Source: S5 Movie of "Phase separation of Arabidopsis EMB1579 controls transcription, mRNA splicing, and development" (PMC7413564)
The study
The authors examine what the plant nuclear protein EMB1579 does in Arabidopsis, and the physical properties of the bodies it forms in root cell nuclei and, as purified protein, in the test tube.

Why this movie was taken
It is a "half-bleach" test on one condensate formed in vitro; no cells are present. Full-length recombinant EMB1579, made in insect cells, was labelled with the green dye Oregon Green, so the signal reports EMB1579 itself. Roughly half of the condensate was bleached with 488-nm and 405-nm lasers at 100% power for 0.08 s, on a laser scanning confocal microscope. Single panel. Intensity is shown in false colour; the scale is not given, but it appears to run from blue (low) through green and red to magenta/grey (high). Frames are 0.2 s apart; the printed clock runs from -0.4 s to 40.0 s, with negative times presumably before the bleach. Which half was bleached is not stated. Scale bar 1 µm.

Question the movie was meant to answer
After part of a condensate is bleached, how does fluorescence in the bleached and unbleached parts behave over time?

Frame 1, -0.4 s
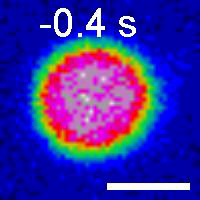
Purified EMB1579 has separated here into a dense, protein-rich condensate surrounded by dilute solution. With no cells, chromatin or motors present, whatever happens next must come from the protein's own interactions and from diffusion. In other condensates, many weak, short-lived contacts between multivalent or disordered protein regions hold the dense phase together while letting molecules change partners; EMB1579 probably works similarly. Oregon Green marks the protein itself, so intensity roughly reports where unbleached EMB1579 is.

The condensate is still intact, before the bleach. It is nearly round and about 1.5 µm across, as expected if surface tension shapes a liquid, though a round body could also have gelled after forming. EMB1579 is strongly enriched throughout the interior over a very weak surrounding signal, with no dark half or hollow core. The fine interior speckle is probably detector noise, and the graded rim largely optical blur, so neither shows internal structure.

Bleaching will destroy dye on one half without removing protein. If EMB1579 moves freely inside, bleached and unbleached molecules should mix, so the dark half gains signal while the other loses it. Refilling from solution would brighten the dark half without that matching loss; a solid would keep a sharp boundary.

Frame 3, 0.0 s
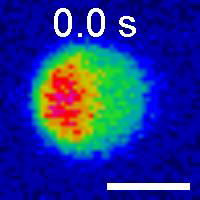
The laser has now destroyed much of the Oregon Green on one side of the condensate, so EMB1579 molecules there are mostly still present but dark. Signal was steady until -0.2 s, then fell within one frame to an intermediate level across that half. The body keeps its rounded outline, so bleaching did not visibly disrupt the dense phase; the dimmed side's slight apparent shrinkage is expected when its blurred rim weakens.

The other half also lost signal, though less, and brightness grades across the middle with its peak well away from the bleached side. Stray bleaching light probably explains much of this, because crossing a half-width of about 0.7 µm in some 0.2 s would need diffusion near 1 µm²/s, fast for many condensates. Some mixing during the pulse remains possible. My earlier sharp-boundary criterion therefore needs correcting: a solid would simply preserve this graded pattern, whereas mobile EMB1579 should flatten it.

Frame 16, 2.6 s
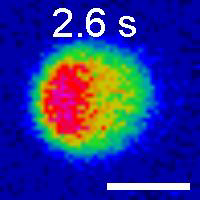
EMB1579's dye signal is returning throughout the condensate, not only where it was bleached. Relative to the pre-bleach level, the bleached half climbs from roughly a third to 46% over 2.6 s. The unbleached half also climbs, from about 69% to 78%. Internal mixing alone should drain that half, so something is adding signal: labelled EMB1579 exchanging in from solution, or Oregon Green returning from a reversible dark state. Transient dye dark states are a known complication in bleaching experiments (PMC4169462).

Part of the gain is a quick step of a few percent in the first 0.2–0.4 s, of similar size in both halves. Protein slow enough to keep the gradient could not spread so evenly so fast, so dye recovery is the likelier cause of that step.

Within the bleached half, protein near the midline has regained about the same share of its loss as protein at the far edge. No front is moving in from the unbleached half, although slow mixing could be hidden beneath the general gain.

The surviving gradient argues against diffusion near 1 µm²/s and supports stray light as the cause of the other half's initial dimming.

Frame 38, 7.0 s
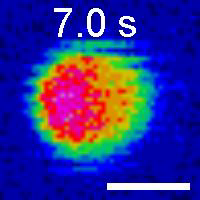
EMB1579's signal keeps recovering in both halves. By 7.0 s the bleached half is at about 56% of its pre-bleach level and the unbleached half at about 85%. Their difference has shrunk only modestly, from about 36 to 29 percentage points. Strong signal now reaching across the midline is therefore mostly a general rise on a graded pattern, not a front of molecules crossing over.

The share of lost signal regained is nearly the same just past the midline and at the far edge, and it is larger in the unbleached half. Mixing alone would do the opposite, filling the midline first and draining the unbleached side. Entry through the rim, if internal movement were slow, should make the rim lead, which is not seen either. Dye recovery in place fits this, as would solution protein permeating the whole network; entry from above or below remains possible.

If mixing did all the levelling, diffusion would be at most about 0.01 µm²/s. The ragged edge comes from movement during this scan, not deformation.

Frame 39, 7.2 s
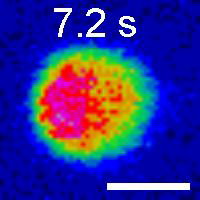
EMB1579 shows no net redistribution over this 0.2 s. The unbleached half stays at about 85% of its starting level and the bleached half at about 56%, within scan-to-scan flicker. Even at 0.01 µm²/s, the most I would allow, a molecule would wander only about 0.06 µm along one direction in this time, less than the optical blur.

The outline is smooth and rounded again. The whole condensate now sits roughly 0.04 µm lower than just before 7.0 s, so the strips in that scan recorded a small slip of the condensate or stage while it was being scanned. The body moved as a unit and neither half changed brightness with it. It is therefore not evidence of a liquid drop relaxing under surface tension, nor of a large change of focus.

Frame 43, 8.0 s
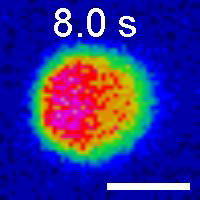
EMB1579 shows at most a slight further refilling of the bleached half over this 0.8 s. Intermediate signal comes a little closer to that half's far edge, mainly along its lower flank, but this front moves back and forth between scans, so I would not count it as a distinct step. The unbleached half stays brightest, with no clear loss, and its strongest signal still ends near the midline.

This is compatible with slow mixing. If diffusion is about 0.01 µm²/s, a guess within my earlier limit, the side-to-side difference in a 1.5 µm sphere would shrink by only about 6% in 0.8 s, easily hidden by the flicker. Trapped, non-exchanging EMB1579 would look the same over so short a time, so only longer intervals can separate slow exchange from an immobile fraction. The outline remains rounded, with no sign that the dense phase is growing or dissolving.

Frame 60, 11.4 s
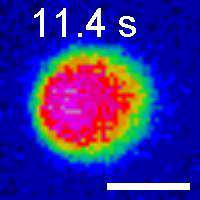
EMB1579's signal is still recovering on both sides. Over 3.4 s the bleached half rises from about 58% to 64% of its pre-bleach level, and the unbleached half from about 86% to 90%. Strong signal that ended near the midline now fills much of the bleached half's interior because the whole graded pattern has been raised. The difference between the halves falls only from about 28 to 25 points. At 0.01 µm²/s, mixing alone should have removed nearly a quarter of it, so mixing is slower than that or contributes little.

The gain in the unbleached half runs against the drain that mixing requires. A fast dark-state recovery should mostly be over, so this leaves a slower dye recovery or exchange with EMB1579 in solution. The outline barely changes; one-for-one exchange would not enlarge the condensate, and a steady outline makes a large focus change unlikely. The scan at 11.4 s is itself slightly bright, so its extent should not be overread.

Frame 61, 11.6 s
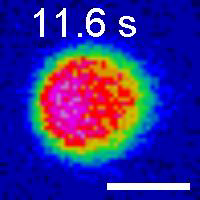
EMB1579 shows no resolvable net movement over this 0.2 s. Even at 0.01 µm²/s, a molecule would wander only about 0.06 µm along one direction, and the side-to-side difference would shrink by under 2%, well below the flicker.

Strong signal still fills much of the bleached half's interior and the far edge remains dimmest, so the halves are still unequal, at roughly 65% and 90% of their starting levels.

The highest levels have fallen back into the unbleached half and the midline is more speckled, because the 11.4 s scan was slightly above the trend and this one slightly below it. Molecules this slow could not have drained away so quickly. Averaged over neighbouring scans, however, the unbleached half is clearly above its level at 8.0 s, so the flicker does not remove the need for an added source beyond internal mixing.

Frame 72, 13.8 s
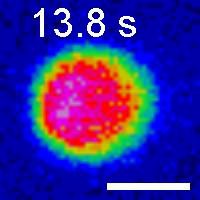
EMB1579's signal continues to rise slowly in both halves: over 2.2 s the bleached half goes from about 65% to 68% of its pre-bleach level and the unbleached half from about 90% to 92%. High signal crosses the midline again, as it did at 13.0 s before retreating at 13.4 s, so this is a slow trend within flicker, not a step.

The bleached half's far edge is still dimmest but gains as much as its interior, so nothing is spreading outward from the midline. About two thirds of the initial 36-point difference remains. Mixing at 0.01 µm²/s would have left about a third, so internal movement looks slower than that, unless a brightness gain common to both halves is masking some of the levelling.

The unbleached half is gaining, not merely failing to lose. Exchange with solution or slow dye recovery must therefore outweigh any drain into the bleached half. The rounded outline is unchanged.

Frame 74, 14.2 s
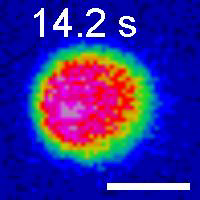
EMB1579 shows no resolvable net redistribution over this 0.4 s. Even at 0.01 µm²/s, which now looks too fast, a molecule would wander about 0.09 µm along one direction and the side-to-side difference would shrink by only about 3%. The far edge of the bleached half is still dimmest, and its flanks shift in opposite directions between scans, so there is no consistent advance.

In the unbleached half, the very highest signal gathers into one patch roughly 0.25 µm across, after being scattered differently in each of the preceding scans. Molecules this slow could hardly assemble such a patch in 0.2 s, so it is probably noise near the top of the intensity scale rather than a denser EMB1579 subdomain. The midline keeps the high signal seen at 13.8 s, as expected from the slow rise across the whole body. The rounded outline is unchanged.

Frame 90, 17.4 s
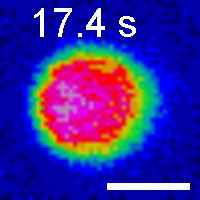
EMB1579's signal is still recovering, and the bleached half has gained a little more over these 3.2 s, from about 69% to 73% of its pre-bleach level. Its interior is more evenly filled, though the gain flickers: it reached outward around 15.8 s, partly retreated by 16.4 s, then returned.

The unbleached half rises as well, to about 94%, so it has now regained most of what the bleach took. The halves still differ by about 22 points, some 60% of the initial difference, whereas mixing at 0.01 µm²/s would have left about a quarter.

Internal mixing should by now have drained the unbleached half noticeably. In liquid coacervates studied elsewhere, half-bleaching made the unbleached half dip as molecules exchanged between halves, while exchange at fixed binding sites gave little dip (PMC9758202). This condensate shows no dip after its initial dimming, so exchange with solution or slow dye recovery dominates what is seen. The 14.2 s bright patch has scattered, supporting noise.

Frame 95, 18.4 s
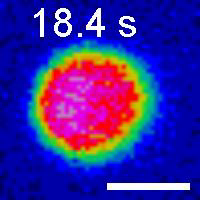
EMB1579 shows at most slight further recovery near the bleached half's far edge over this 1 s. High signal ends a little closer to that edge, but this boundary moved out by 17.8 s, fell back at 18.0 s and moved out again, so I would not count it as a distinct step. A broader weak band lay along this edge before the bleach too, so its width is a poor guide to how much bleached EMB1579 remains there.

The bleached half averages about 74% of its pre-bleach level and the unbleached half about 95%, so a clear difference survives. The very brightest patches change shape between scans but stay in the unbleached half. That half continues to edge upward where mixing would drain it, so added signal still hides any exchange between the halves. The condensate stays rounded and of similar size.

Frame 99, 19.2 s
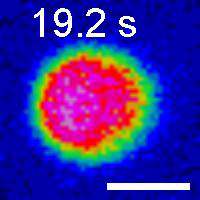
EMB1579 shows no resolvable net redistribution over this 0.8 s. High signal reaches farther into the bleached half's interior at 18.6 s, retreats at 19.0 s and partly returns by 19.2 s. Reversals this fast exceed what slowly diffusing protein could produce, so they are most likely flicker.

The brightest signal still lies in the unbleached half, at about 95% of its starting level, against about 76% in the bleached half. Slightly over half of the initial difference therefore remains, well above the fifth expected from mixing at 0.01 µm²/s. That value is too high for this condensate. The excess does not by itself prove trapped EMB1579: slower mixing, or recovery in place that leaves some dye permanently bleached, would look the same. The rounded outline and overall size hold steady.

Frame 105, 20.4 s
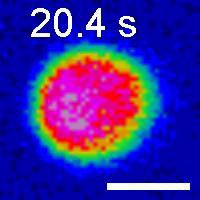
EMB1579 shows no distinct redistribution over these 1.2 s, only the continuing slow rise: the bleached half edges up to about 77% of its pre-bleach level and the unbleached half to about 96%. High signal runs more continuously toward the far edge at 20.4 s, while the lower flank turns patchy again. Slow molecules could not reverse within 0.2 s, so this is flicker. About half of the initial side-to-side difference remains.

The brightest patches form, scatter and regroup between scans, so the cluster at 20.4 s is not evidence of a denser EMB1579 subdomain. They nevertheless keep favouring the unbleached half, in line with the difference that remains. That half shows no loss, so supply from solution or slow dye recovery is still adding signal. The steady, rounded outline gives no sign of growth or dissolution.

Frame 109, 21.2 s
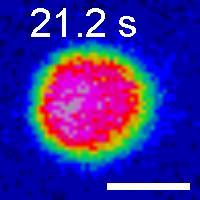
EMB1579 in the bleached half looks slightly higher and more even than at 20.4 s, but little of this is movement during these 0.8 s. The patchy interior and lower flank fill within a single 0.2 s scan, too fast for protein this slow. The 21.2 s scan lies a little above the trend in the bleached half while 20.4 s lies on it, so the apparent gain is mostly a high fluctuation on top of the slow rise.

High signal now runs almost without a break from the unbleached half across the midline. Averaged over neighbouring scans, though, the bleached half is at about 78–79% of its pre-bleach level and the unbleached half at about 97%, so the difference remains substantial. The brightest patches stay mainly in the unbleached half. Unfinished exchange, a poorly exchanging fraction or permanently bleached dye held in place could each explain this. The unbleached half shows no loss, and the outline stays rounded.

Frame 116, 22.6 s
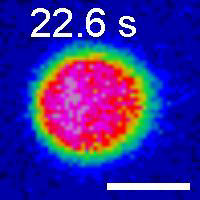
EMB1579 shows no distinct redistribution over these 1.4 s. High signal along the bleached half's lower flank reaches nearer the edge at 22.6 s, but it weakened and refilled several times in between, and that half's interior has become patchier again. The evenness at 21.2 s was partly a high fluctuation. Beneath this flicker the bleached half averages about 80% of its pre-bleach level, close to a one-point gain.

The unbleached half is now at about 98%, nearly all it had before the bleach. Roughly half of the initial side-to-side difference persists. Random noise should not favour one side so consistently, and the brightest patches still fall mostly in the unbleached half, so bright EMB1579 is richer there. Unfinished mixing, a poorly exchanging fraction or dye permanently bleached in place would all fit. The outline stays rounded.

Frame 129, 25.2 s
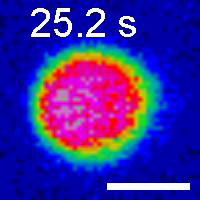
EMB1579's recovery is now uneven between the halves. Over these 2.6 s the bleached half still creeps up, from about 80% to 81% of its pre-bleach level, while the unbleached half holds near 98%. High signal fills the bleached interior well at 23.0 and 24.4 s but is patchier at 24.0 and 25.2 s, so the gain shows only in averages over several scans.

The unbleached half offers a useful control: its own upper flank also weakens and refills between scans. Similar shifts at the bleached edge therefore need not reflect EMB1579 moving in.

About 45% of the initial side-to-side difference persists, far more than the seventh left by mixing at 0.01 µm²/s. The levelling so far has come from the bleached half gaining more, with no loss from the other. A slow source plus little internal mixing would do this, with a poorly exchanging or permanently bleached fraction possible. The condensate remains rounded, without visible growth or dissolution.

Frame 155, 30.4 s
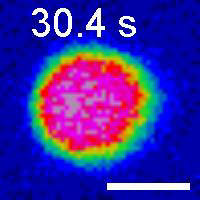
EMB1579's signal has evened out a little more over these 5.2 s because the bleached half keeps gaining, from about 81% to 85% of its pre-bleach level, while the unbleached half rises only a point or so, to its starting level. The patchy weak spots of 25.2 s are mostly filled. The brightest patches reach the middle at 29.6 s and extend past it at 30.4 s, having retreated at 27.8 and 28.6 s; 30.4 s is itself slightly bright in the bleached half, so their reach is tentative.

About 40% of the initial difference remains, so the bias toward the unbleached half is real. Mixing at 0.01 µm²/s would have left a tenth. The unbleached half has regained essentially all it lost although its neighbour stayed darker throughout, which mixing alone cannot produce. Supply from solution or dye recovery is needed. The condensate stays rounded and similar in size, which argues against a large focus change.

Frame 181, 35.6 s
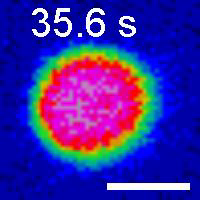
EMB1579's recovery has slowed strongly. Over these 5.2 s the bleached half gains only about a point, to 86% of its pre-bleach level, and the unbleached half holds at about 99%. High signal runs without a break from one half through most of the other, which makes the condensate look evenly mixed, but the bleached half is still clearly dimmer. The brightest patches extend past the midline at 35.6 s after retreating at 31.2 and 33.8 s, so their spread is not a steady advance.

Over a third of the original side-to-side difference remains, where mixing at 0.01 µm²/s would have left about a fifteenth. Slower mixing, a poorly exchanging EMB1579 fraction or dye permanently bleached in place could account for it. Most of the lost signal has returned, but dye recovery may be part of that, so it does not by itself show that most EMB1579 is mobile. The condensate stays rounded and similar in size.

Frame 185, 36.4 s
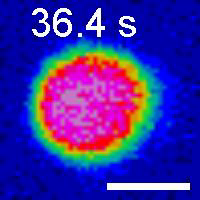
EMB1579 shows no resolvable net redistribution over this 0.8 s; the halves stay near 86% and 99% of their starting levels. The brightest patches gather in a band across the middle at 36.0 s, fall back mainly into the unbleached half at 36.2 s, then scatter widely and past the midline at 36.4 s. Slow molecules could not regroup that fast, so this is noise on a gently sloping distribution.

The strongest cluster still lies in the unbleached half, and high signal on the bleached half's lower flank stops a little farther from the edge. Its faint outer signal also spreads farther outward than on the other side, as it did before the bleach. A shortage of unbleached EMB1579 would not cause that, so uneven blur or a sloping surface probably does, and this flank says little about leftover bleaching. The condensate remains rounded, without visible growth or dissolution.

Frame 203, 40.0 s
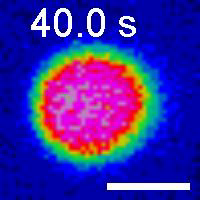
EMB1579 ends the recording with its two halves similar but not equal: the bleached half is at about 87% of its pre-bleach level and the unbleached half at about 98–99%, with little net change over these last 3.6 s. The brightest patches are scattered past the midline, the densest group still on the unbleached side.

About a third of the original difference remains, or under a fifth if scaled to total brightness; mixing at 0.01 µm²/s would have left about 5%. Unfinished exchange, a poorly exchanging EMB1579 fraction or permanently bleached dye would all leave such a bias.

Overall, the bleached half refilled over tens of seconds without change of shape, while the unbleached half regained what it lost and never declined. No front crossed from one half to the other. The added signal, from exchange with solution or dye recovery, therefore accounts for much of the recovery. Internal mixing is possible beneath it but not shown, and would have to be slow, probably no faster than about 0.006 µm²/s.

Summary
Purified EMB1579 forms a dense, rounded condensate about 1.5 µm across, in dilute solution. No other cell components are present, so its own interactions and diffusion must account for the behaviour, probably many weak contacts that let molecules swap partners. At -0.4 s, labelled EMB1579 fills the interior. At 0.0 s the bleached half is left with roughly a third of its signal and the other half with about 70%, probably through stray light. Both halves then brighten together. By 7.0, 17.4 and 40.0 s the bleached half is at about 56, 73 and 87% of its starting level, and the unbleached half at about 85, 94 and 98–99%. Whole-condensate signal recovers from about 50 to 91% with a time constant near 15 s. Recovery inside the bleached half has no front: protein near the midline and at the far edge regain the same share of their loss. Exchange with solution or reversible dye recovery must therefore supply much of the signal. Internal mixing may add to it but is not resolved. The condensate keeps its shape and size.

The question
Partly answered. The bleached half recovers most of its signal over tens of seconds. The unbleached half drops at the bleach, returns to its starting level by about 25–30 s and never declines in between. The halves converge because the bleached one gains more; about a third of their initial difference is left at 40 s. In other liquid condensates, internal mixing shows as a dip of the unbleached half (PMC9758202). No such dip follows the bleach here, so the movie does not demonstrate mixing inside the condensate. If mixing occurs, diffusion is probably no faster than about 0.006 µm²/s; if the added signal explains everything, it could be near zero. Levels are read from false colour without a scale, and this is a single condensate.

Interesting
1. The unbleached half regained a larger share of its loss than the bleached half, the reverse of what mixing predicts. EMB1579 exchanging with solution throughout the body, or Oregon Green recovering in place, would fit. A small, even step in the first 0.2–0.4 s favours some dye recovery. The rise is nearly certain, its cause is not. Bleaching whole condensates, with a chemically fixed control, would separate these.

2. Faint outer signal was already broader on the bleached side at -0.4 s, so it does not report leftover bleaching; a sloping surface, contact with the glass or uneven blur is likelier. At 7.0 s the condensate slipped about 0.04 µm and stayed there, without a brightness step or change in width. A large focus change is therefore unlikely, but a gain of several percent cannot be excluded. Z-stacks and fiducial beads would test this.

3. The bleached half seems to level off below the other. A poorly exchanging EMB1579 fraction, unfinished exchange or permanently bleached dye could explain this; confidence is low. In the paper's fusion movie, larger EMB1579 condensates merge over minutes and still have an uneven outline after about 33 min, which suggests a very viscous or partly gelled phase. Longer raw-intensity recordings of fresh and aged condensates would help.

